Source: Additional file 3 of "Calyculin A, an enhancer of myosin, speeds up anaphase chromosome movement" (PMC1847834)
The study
The authors film living spermatocytes of the crane fly Nephrotoma suturalis in meiosis I, held in a fibrin clot and perfused with insect Ringer's solution or drugs. They test what Calyculin A, which inhibits myosin light chain phosphatase and so is expected to keep myosin phosphorylated, does at different stages of division.

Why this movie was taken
It is the example of a cell treated in prometaphase. 50 nM Calyculin A is added at 13:41:00 on the printed clock, so the earlier frames show the same cell before the drug. Single-panel phase-contrast, with no fluorescent marker. These cells have three autosomal bivalents and two sex univalents; the caption says two autosomal bivalents are in focus. The clock runs from about 13:30:50 to 13:56:00, about 25 min in 376 frames, so about 4 s per frame (calculated); playback is 120× real speed. No scale bar is given. A second cell is partly visible at upper right.

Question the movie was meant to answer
Do the position, orientation or movement of the chromosomes, or the course of division, differ before and after Calyculin A is added in prometaphase, and if so how?

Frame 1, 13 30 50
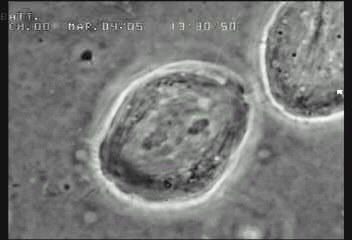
This primary spermatocyte is in meiosis I, before anaphase: two compact, phase-dark bodies, the in-focus autosomal bivalents, lie within a paler spindle region. Dark granules and filaments, probably mostly mitochondria, flank it, as is typical of crane-fly spermatocytes, whose mitochondria line the spindle. Contrast comes only from refractive index and thickness, so kinetochores, microtubules, actin and myosin are not seen directly.

In each bivalent, paired homologues normally attach through their kinetochores to opposite poles. Opposing poleward forces put the bivalent under tension, and it shifts along the spindle until it settles near the equator; homologues then separate at anaphase. Microtubules are central to this, but work in these cells also implicates actin and myosin. By inhibiting myosin light chain phosphatase, Calyculin A should keep myosin phosphorylated and active, testing whether myosin adds to the forces on chromosomes. It also blocks PP1 and PP2A more broadly, so an effect alone would not prove myosin's role.

This is the untreated baseline, about 10 min before drug. The bivalents remain well apart, one compact and tilted along the cell's long axis, the other more diffuse. If the spindle follows that axis, which is my guess, they have not yet aligned at one equator, fitting prometaphase. No furrow is visible.

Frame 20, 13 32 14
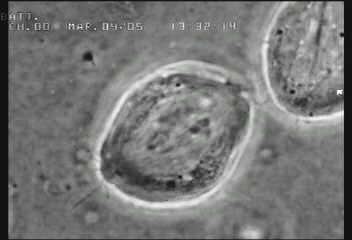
The two bivalents hold their places along the spindle through these 84 s of untreated prometaphase, with no lasting shift toward either pole or toward each other. Holding still does not mean force-free: in a bioriented bivalent, opposing poleward pulls can nearly cancel. Tension and kinetochore attachment are not visible here, so that balance is a guess.

The compact bivalent gradually resolves into two dark lobes along its tilted axis, and the diffuse one becomes a narrower outline with a dark end toward the nearer cell end. The lobes may be the paired homologues seen more clearly as the bivalent tilts slightly, or a small focus change may have exposed them, so this is neither clear stretching nor separation.

Dark granules appear or shift along the cytoplasmic margin while the bivalents stay put, through local transport or by entering focus. With no furrow forming, this gives a slow-moving baseline for judging movement after the drug.

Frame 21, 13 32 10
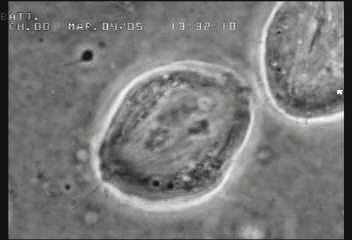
The bivalents keep their places in the untreated spindle. What changes is the optical slice, not the chromosomes: the printed clock seems to read 13:32:18, only about 4 s on, and granules in this cell, its neighbour and the surrounding clot change together, as a refocus would produce.

The new plane helps with bivalent structure. The compact bivalent still shows two joined dark lobes along its tilted axis, so its homologues have not separated. The other bivalent now appears as a broader, lumpy outline around a paler centre, perhaps homologous arms held together by chiasmata with a gap between them. A fainter dark patch lies beside the two, possibly the third autosomal bivalent out of focus.

The diffuse bivalent's earlier dark end is lost in this plane, so that feature and some of the marginal granule changes noted before were probably focus-dependent. Changes in bivalent shape after the drug will need the same caution.

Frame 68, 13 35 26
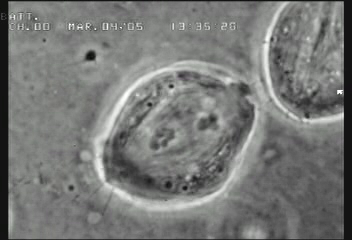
The untreated spindle is still adjusting its chromosomes: the compact bivalent creeps toward the cell end facing the neighbour, by less than its own length, mostly in the second half of this interval. The other bivalent shifts less, so the gap between them widens slightly. Slow, unequal movement suits prometaphase, when poleward forces on homologous kinetochores are not fully balanced. Some of the shift may be the cell body itself moving, since that cell end also advances slightly against the clot. The baseline is therefore not strictly stationary.

Both bivalents now show several joined dark lobes, probably homologues and their chromatid arms seen more clearly in this plane; the homologues have not parted.

At the cell end facing the neighbour, the margin forms a small dark bulge beside a notch, which persists. Locally weakened or contracting actomyosin cortex could cause it, as could cell contact; either way, it precedes Calyculin A and lies at the cell's end, so it is not an equatorial furrow.

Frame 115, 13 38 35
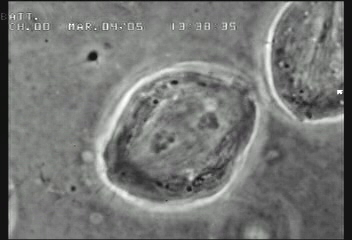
The two bivalents now hold their positions: once the small drift of the whole field is discounted, the earlier creep of the compact bivalent toward the neighbour-facing end has not continued. Both change outline instead. That bivalent broadens, then becomes a rounder cluster, while the other briefly lengthens along the cell axis and then looks lobed again. Uneven pulls could be tilting or rocking them, but focus also varies, so neither rotation nor stretch is established. The homologues have not parted. Fine streaks through the spindle run roughly along the cell's long axis, supporting my guess about its orientation.

The clearest change is cortical. The bulge facing the neighbour swells slightly in the first minute, then flattens, leaving a smoother margin, so it was transient and does not persist, as I suggested earlier. This resembles a bleb, which in other cells retracts as actomyosin reassembles beneath the membrane. This shape change precedes the drug, so later blebbing alone would not indicate a Calyculin A effect.

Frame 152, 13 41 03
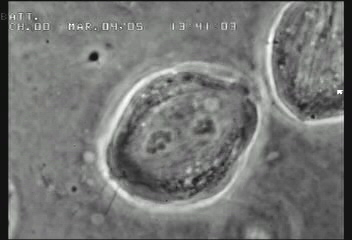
Both bivalents stay in the spindle with their homologues joined, but the compact one drifts back from the neighbour-facing end by less than its own length. Most of this comes in the first minute, and then it nearly holds. A pale round body beside it barely moves, so this is not just the cell shifting. Part of the movement is across the spindle, so changing pulls on its kinetochores could tilt and reposition it. The other bivalent shifts only slightly, keeping the gap similar. It now often looks like a lobed ring, perhaps homologous arms joined at both ends by chiasmata, though focus contributes.

The cortex becomes uneven again: a dark bulge and notch return near the neighbour-facing end and persist, while the opposite end bulges briefly. Local actomyosin weakening or contraction may recur at the cell ends.

Calyculin A was added only about 3 s ago, too recently to explain these changes, so they still belong to the baseline.

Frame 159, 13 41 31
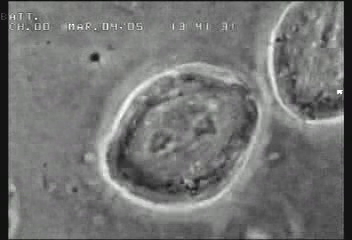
Both bivalents keep their places and spacing in the spindle half a minute after Calyculin A was added, and neither shows homologues parting or a lasting poleward shift. Focus is lost and recovered during this interval, probably from the disturbance of perfusion, so their altered outlines, now more open and ring-like, cannot be read as a change in tension or tilt. The less distinct granules and spindle streaks have the same limitation.

The cell keeps its overall shape, and the notch near the neighbour-facing end is still there, so the cortex shows no sudden contraction or new furrow. The drug must still reach the cell through the fibrin and cross its membrane, and phosphorylation must then build up as kinases act unopposed. No visible response this early is therefore unsurprising, and does not count against a later effect.

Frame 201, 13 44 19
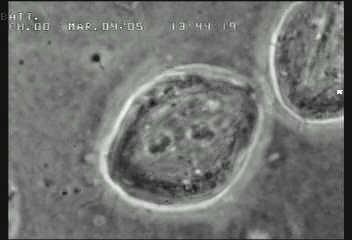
Nearly three and a half minutes into Calyculin A, the bivalents still move only slightly and keep their homologues joined. The one nearer the neighbour creeps away from that end by less than its own length, mainly after 13:43:23, while the other shifts less, partly across the spindle. This continues the small drift seen before the drug, so it need not be a response.

The same bivalent also changes orientation. Its long outline followed the spindle before the drug and in the first minute and a half after it, but from about 13:43:15 it lies tilted, roughly 20 to 35° off that axis. Unequal kinetochore pulls could turn it this way. The farther bivalent, now denser and elongated along the spindle, briefly shrinks to one dark patch before reappearing, and spindle streaks sharpen too, so a slow change of depth could also hide part of a ring and mimic a tilt.

The cortex remains active: the far end pinches into a notch around 13:42:27 and smooths, then a bulge facing the neighbour appears and flattens. This turnover resembles the untreated episodes, so there is no clear sign of altered myosin activity, and no equatorial furrow.

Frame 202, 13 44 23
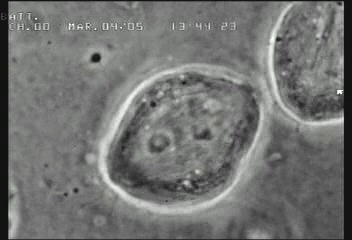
The bivalents hold their positions and spacing in the spindle. Only 4 s have passed and the plane of focus has changed, since granules in the neighbouring cell and specks in the clot sharpen or fade at the same moment. Chromosomes in these cells normally move far too slowly to reshape themselves this fast.

The new plane shows that the bivalent farther from the neighbour, a dense elongated body a moment ago, is a closed ring around a paler centre. This fits homologues still joined on both sides, probably by chiasmata near the arm ends, with no sign of separation about three and a half minutes into Calyculin A. The other bivalent shows a smaller, uneven pair of lobes that still lies somewhat off the spindle axis.

The farther bivalent's elongation in the last note was therefore probably mostly focus. The nearer one's tilt survives the change of depth, so it is less easily explained that way. The cell outline is essentially unchanged, so there is no new cortical contraction or furrow.

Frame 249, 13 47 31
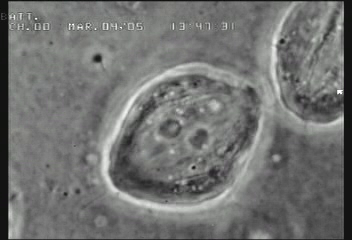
Both bivalents now move more than at any time in the untreated record, beginning about four minutes into Calyculin A. The one nearer the neighbour turns: between about 13:44:30 and 13:46:00 its long outline swings through some 50 to 60°, crossing the spindle axis and ending steeply across it, while focus stays nearly steady. The other, a ring, then travels roughly its own length toward the neighbour-facing end, mainly between 13:45:20 and 13:46:45. Its quickest minute is about twice the quickest of either bivalent before the drug. They end up more side by side across the spindle. Cell drift is too small to explain this.

Unequal poleward pulls on kinetochores could both turn a bivalent and drag it along. This could be ordinary congression toward a shared equator, or force altered by extra myosin phosphorylation or wider PP1/PP2A inhibition; timing alone cannot decide. In human cells, myosin phosphatase also tunes kinetochore attachment through Plk1 [PMC5706962], so even a drug effect need not act through myosin motors.

Both bivalents remain compact, with no sign of homologues parting. The ring dims around 13:45:15 as a dark patch appears farther back in the spindle, so some uncertainty over its identity remains. The far cell end becomes more pointed, but no furrow forms.

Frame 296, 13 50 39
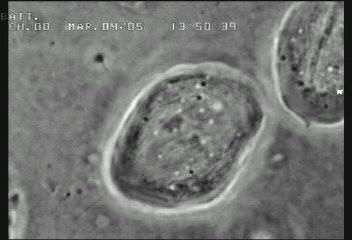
The run along the spindle largely stops about seven minutes into Calyculin A, but both bivalents keep turning. The one nearer the neighbour, standing steeply across the spindle, swings back by about 30° to lie nearer the spindle axis by 13:49:10, then tilts partly away again, and shifts by less than its own length. The farther one stays in place while its open ring closes, from about 13:48:15 to 13:49:45, into a two-lobed body lying along the spindle. That is what a ring turning from face-on to edge-on would give. The clot stays in similar focus, so this is probably real rotation, though slow focus drift may add to it. The two remain roughly side by side, which fits settling near a shared equator or movement that has stalled. The homologues show no parting, and there is no sign of anaphase.

Both bivalents fade to small, uneven patches by 13:50:39. Granules in the neighbour change too, so focus is the likelier cause than compaction or decondensation. The dark patch farther back fades by about 13:48:35.

The cortex is more active: both cell ends sharpen until about 13:49:35, then round off, while the upper flank swells. Altered actomyosin tension could do this, but similar changes preceded the drug. No paired equatorial furrow appears.

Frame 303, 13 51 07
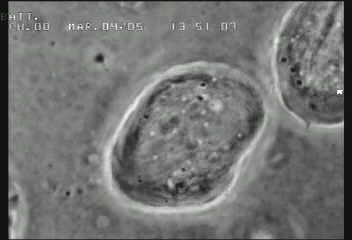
The bivalents keep their places roughly side by side over these 28 s, about ten minutes into Calyculin A, with no poleward run and no parting of homologues. The more distinct one only condenses in outline into a paired-lobe oval by 13:50:59, while its partner fades and shifts slightly. Granules in the neighbour change over the same seconds, so this is mainly a new focal plane, and it supports reading the last note's fading as focus rather than decondensation. A third faint body appears between the distinct bivalent and the neighbour-facing end, perhaps the third autosomal bivalent or a sex univalent.

The cortex does change: the flank on the lower side indents gradually and swells beside the dent, while the small kink on the upper flank smooths. Local actomyosin contraction next to a weaker patch could do this, and sustained myosin phosphorylation might favour it. The dent is one-sided, however, and anaphase has not begun, so it is not convincingly a cleavage furrow.

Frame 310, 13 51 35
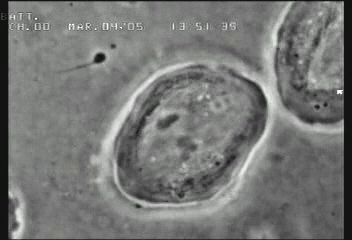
The bivalents stay put, side by side across the spindle, about ten and a half minutes into Calyculin A, with homologues still joined. The abrupt change by 13:51:11 is a refocus, because a thin-tailed body in the clot and the neighbour's granules change with it. In the new plane, one bivalent is a dense rod lying roughly along the spindle and its partner an irregular, lobed cluster. Both then hardly move. The rod's orientation fits homologous kinetochores pulled toward opposite poles, though tension itself is not visible. Neither bivalent runs poleward, so the pulls are probably balanced, or movement has stalled.

The third faint body is lost in this plane, so its identity remains unsettled. The kink on the upper flank is present here, so its smoothing in the last note was probably focus; the lower dent also looks shallower. Both lie toward the neighbour-facing end rather than in line with the bivalents, which argues against a cleavage furrow.

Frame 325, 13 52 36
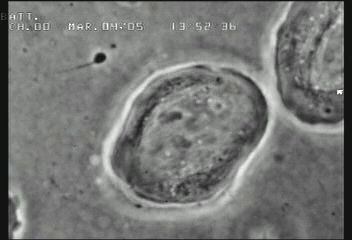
The bivalents still hold their places side by side about eleven and a half minutes into Calyculin A, with no poleward run and no parting of homologues. The rod-like one keeps its length until about 13:52:16, then its far end fades and it seems to turn slightly away from the spindle axis. Its lobed partner shifts by a fraction of its length and pales. Unequal kinetochore pulls could tilt a bivalent this way, but the neighbour's granules change too, so a slow focus drift probably explains much of it. Two faint patches become clearer, one between the bivalents on the neighbour-facing side and one toward the far end. They may be the third autosomal bivalent or sex univalents.

The cortex changes more convincingly: from about 13:52:04 the far end pushes outward and narrows, its bulge filled with granule-poor cytoplasm. Uneven actomyosin tension could produce this, perhaps favoured by the drug, although this end also bulged beforehand. It lies at the cell's end, not at the equator, so it is not cleavage.

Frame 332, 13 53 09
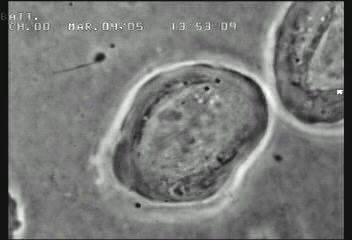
The bivalents still hold their places about twelve minutes into Calyculin A, with no poleward run or sign of homologues parting. A refocus by 13:52:40 brings up new granules here and in the neighbour, and in this plane the rod-like bivalent is a pale, smooth oval in the same position and its lobed partner a vague patch. The oval keeps the flatter tilt that the rod began to take just before the refocus, roughly 20° off its earlier line along the spindle. A small real turn is therefore possible, although this depth may simply cut the bivalent differently. Fine streaks along the spindle become clearer by 13:53:00, suggesting that its fibre array persists, though microtubules are not seen directly.

The far cell end now carries a distinct, rounded lobe of granule-poor cytoplasm. Its sudden clarity is partly focus, but the kink at its upper edge sharpens afterwards in a steady plane. This resembles a bleb, where pressure pushes membrane out past a weakened or detached cortex. Sustained myosin activity could raise that pressure, but earlier untreated bulges keep drug causation uncertain. The equator shows no paired furrow.

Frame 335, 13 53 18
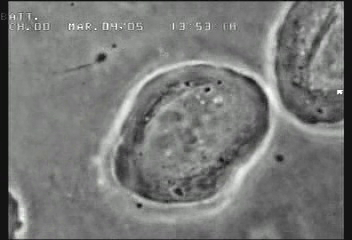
The chromosomes show no detectable movement over these few seconds, about twelve minutes into Calyculin A. Focus leaves one depth of the spindle and then nearly returns to it, as the clot's tailed body fading and reappearing shows. The plane passed through contains an elongated, lobed body along the spindle with a smaller dark body beside it; neither shows homologues clearly parting. The smaller one lies at about the place of the lobed bivalent, and may be another slice through it. The elongated one lies toward the neighbour-facing end, where a faint third patch has appeared before, so it is perhaps the third autosomal bivalent at a different depth. When focus returns, the pale oval reappears where the rod-like bivalent has been, well to one side of the elongated body. This fits several chromosomes at different depths near the middle of the spindle, rather than any of them moving.

The far-end lobe and its kink persist through the different planes, so this bulge is a real deformation of the cell surface, consistent with a bleb. It neither grows clearly nor retracts, and no paired equatorial furrow forms.

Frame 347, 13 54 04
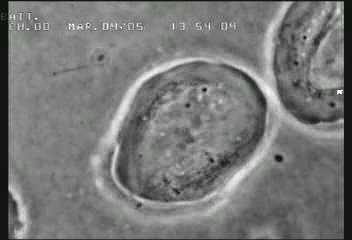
About thirteen minutes into Calyculin A, the chromosomes still hold their places in the spindle, with no poleward run or homologues clearly parting. Through a nearly steady plane until 13:53:56, the pale oval, the central lobed body and a fainter patch beside them keep their spacing. By position, the oval is the bivalent seen earlier as a rod and the central body its lobed partner, while the fainter patch could be the third bivalent or a sex univalent. Balanced kinetochore pulls or stalled movement would look alike. The oval's fading by 13:54:04 is a refocus, since the clot's tailed body fades too.

The cortex changes more. The dent in the lower flank flattens gradually, mostly before that refocus, leaving a straighter margin, so it was a reversible deformation and not a cleavage furrow. Local actomyosin contraction may have relaxed there. The far-end lobe persists, its upper kink now a sharp step, but it does not clearly grow. A bleb that lasts this long without retracting would fit altered cortical tension under the drug, but this remains a guess.

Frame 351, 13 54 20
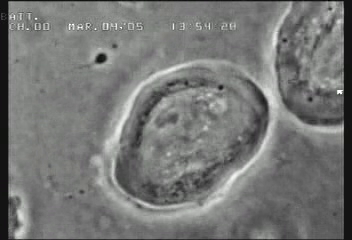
The chromosomes show no detectable movement over these 16 s, about thirteen minutes into Calyculin A. A refocus within the first 4 s, which also brings the clot's tailed body into view, exposes a dark, two-lobed chromosome beside the spindle's upper flank. It then holds its shape, place and tilt through a nearly steady plane. Its joined lobes, lying roughly along the spindle, fit a bivalent whose homologues have not parted. It lies where the pale oval was, so it is probably the same bivalent cut at another depth. Balanced kinetochore pulls or stalled movement remain equally possible.

This plane also cuts a continuous dark layer around the upper flank of the spindle, probably the mitochondrial sheath, so that side shows no obvious breakdown of cell organisation.

The lower flank is dented again as soon as focus changes, so the flattening I took for cortical relaxation may have been at least partly optical. The far-end step also softens, so its sharpness depends on depth. No paired equatorial furrow is visible.

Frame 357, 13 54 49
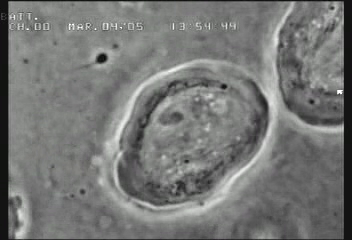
The chromosomes stay put in the spindle almost fourteen minutes into Calyculin A. The two-lobed one beside the upper flank moves little beyond the field's slight drift over these roughly 25 s, and its lobes stay joined, so its homologues, if it is a bivalent, have not parted. Its outline gradually becomes smoother and its tilt a little flatter, turning slightly off the cell's long axis. Unequal kinetochore pulls could rock it, but the neighbour's granules also change, so slow focus drift explains this as well. Nothing here separates balanced forces from stalled movement.

The step above the far-end lobe sharpens again by about 13:54:32 and then persists, while the lobe does not clearly grow. The probable mitochondrial sheath appears to end near this step, leaving granule-poor cytoplasm in the lobe. That fits a bleb filled with fluid cytoplasm beyond the organelle layer, with cortex constricting or anchored at its neck, though this is a guess. The lower flank remains dented, but no paired equatorial furrow forms.

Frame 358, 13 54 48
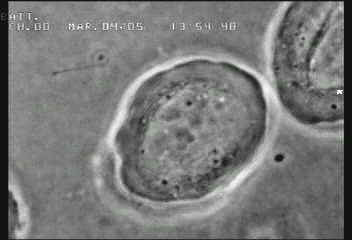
The chromosomes do not detectably move over this step of about 4 s (the printed clock seems to run from 13:54:44 to 13:54:48), nearly fourteen minutes into Calyculin A. Focus shifts to another depth, as the clot's tailed body and the neighbour's granules show. The two-lobed chromosome beside the upper flank pales but stays in place, while a lobed cluster around a paler centre appears deeper in the spindle, with a smaller patch nearby. The cluster is probably a bivalent with its homologues still joined. It lies roughly across the spindle from the two-lobed body, fitting chromosomes grouped near an equator, though balanced pulls and stalled movement still look alike.

The step by the far-end lobe persists as a notch below a granule-poor shoulder, supporting a real surface deformation. The lower-flank dent nearly disappears in this plane, so its earlier flattening was probably mostly optical, not cortical relaxation. No paired equatorial furrow is visible.

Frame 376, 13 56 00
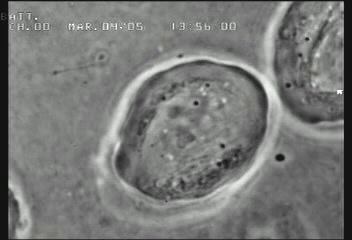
A travelling deformation of the cortex now runs around the far cell end, about fifteen minutes into Calyculin A. The dark, granule-poor bulge starts next to the upper flank with a notch below it, then slides steadily along the margin toward the lower flank. By 13:56:00 a step lies behind it, and the shoulder ahead has flattened. This weakens my idea of a bleb with an anchored neck. More likely, cortex contracts behind the bulge while weaker cortex yields ahead, as in the circulating blebs of some other cells. Sustained myosin phosphorylation could favour this, but earlier untreated bulging leaves the cause open.

The central lobed chromosome keeps its place and becomes more triangular, while the one beside the upper flank shifts only slightly. Neither shows homologues parting, so the deformation does not carry the chromosomes with it. The movie ends with no visible anaphase or equatorial furrow, which could mean delay or simply unfinished prometaphase.

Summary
In crane-fly meiosis I, paired homologues attach to opposite poles, and opposing pulls, mainly through microtubules and possibly helped by actin and myosin, position each bivalent. Before drug (13:30:50 to 13:41:00), the two in-focus bivalents lay apart along the probable spindle axis. One crept toward a pole and back by less than its own length, and the cortex bulged and flattened at the cell ends. Calyculin A brought little change at first. From about 13:43:15 the bivalent nearer the neighbour tilted off the spindle axis, and between 13:44:30 and 13:46:00 it swung through some 50 to 60°. Mainly between 13:45:20 and 13:46:45 the other ran about its own length along the spindle, so that they came to lie side by side. The first then swung partly back, while the second's ring closed into a rod along the spindle. Afterwards the visible chromosomes largely held their places. From about 13:52:04 the far cell end bulged, and between 13:54:48 and 13:56:00 the bulge travelled along the cortex. I saw no homologues separate, no anaphase and no equatorial furrow.

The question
Largely yes for position, movement and orientation. Before the drug, shifts were slow, and the nearer bivalent lay within about 10° of one direction whenever its outline could be read, although it was too round to read for about two minutes. After the drug came the large swing, a run whose quickest minute was about twice the fastest before, and a ring turning edge-on. Much of this happened while the clot stayed in similar focus, so focus alone is an unlikely cause, though movement in depth may hide or exaggerate some of it. One cell without a matched untreated prometaphase record cannot separate this from ordinary congression. In crane-fly anaphase, Calyculin A speeds the autosomes and makes sex chromosomes move erratically along the spindle [PMC8218814], so a drug effect is plausible. A role for myosin is not shown: the drug also blocks PP1 and PP2A, and myosin phosphatase affects kinetochore attachment in human cells [PMC5706962]. Division had not reached anaphase by 13:56:00, so delay cannot be told from unfinished prometaphase.

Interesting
1. The far-end bulge travels along the margin (13:54:48 to 13:56:00). Local contraction behind it and weaker cortex ahead could drive this. I am confident of the movement but unsure of the cause, because bulges also preceded the drug. Imaging myosin and membrane markers, with and without a myosin inhibitor, would test it.

2. A granule-poor rim beneath the cortex looks wider late on (13:53:56 and 13:56:00) than at 13:41:15, when a brief change of focus gave a similar depth just after drug addition. Organelles may be withdrawing from the cortex, perhaps through actomyosin contraction. I am only fairly sure, since that earlier image is poor. A pale outline outside the cell was already present at 13:41:15, so it is not evidence of later rounding or shrinkage. Mitochondrial labelling in z-stacks, with solvent controls, would test the rim.

3. One bivalent's turn (13:44:30 to 13:46:00) overlaps the other's run (13:45:20 to 13:46:45). Changing kinetochore pulls along the whole spindle could cause both, or the overlap may be chance. I am confident of the overlap but not of a link. Tracking labelled kinetochores in three dimensions, in treated and untreated prometaphase cells, would test it.

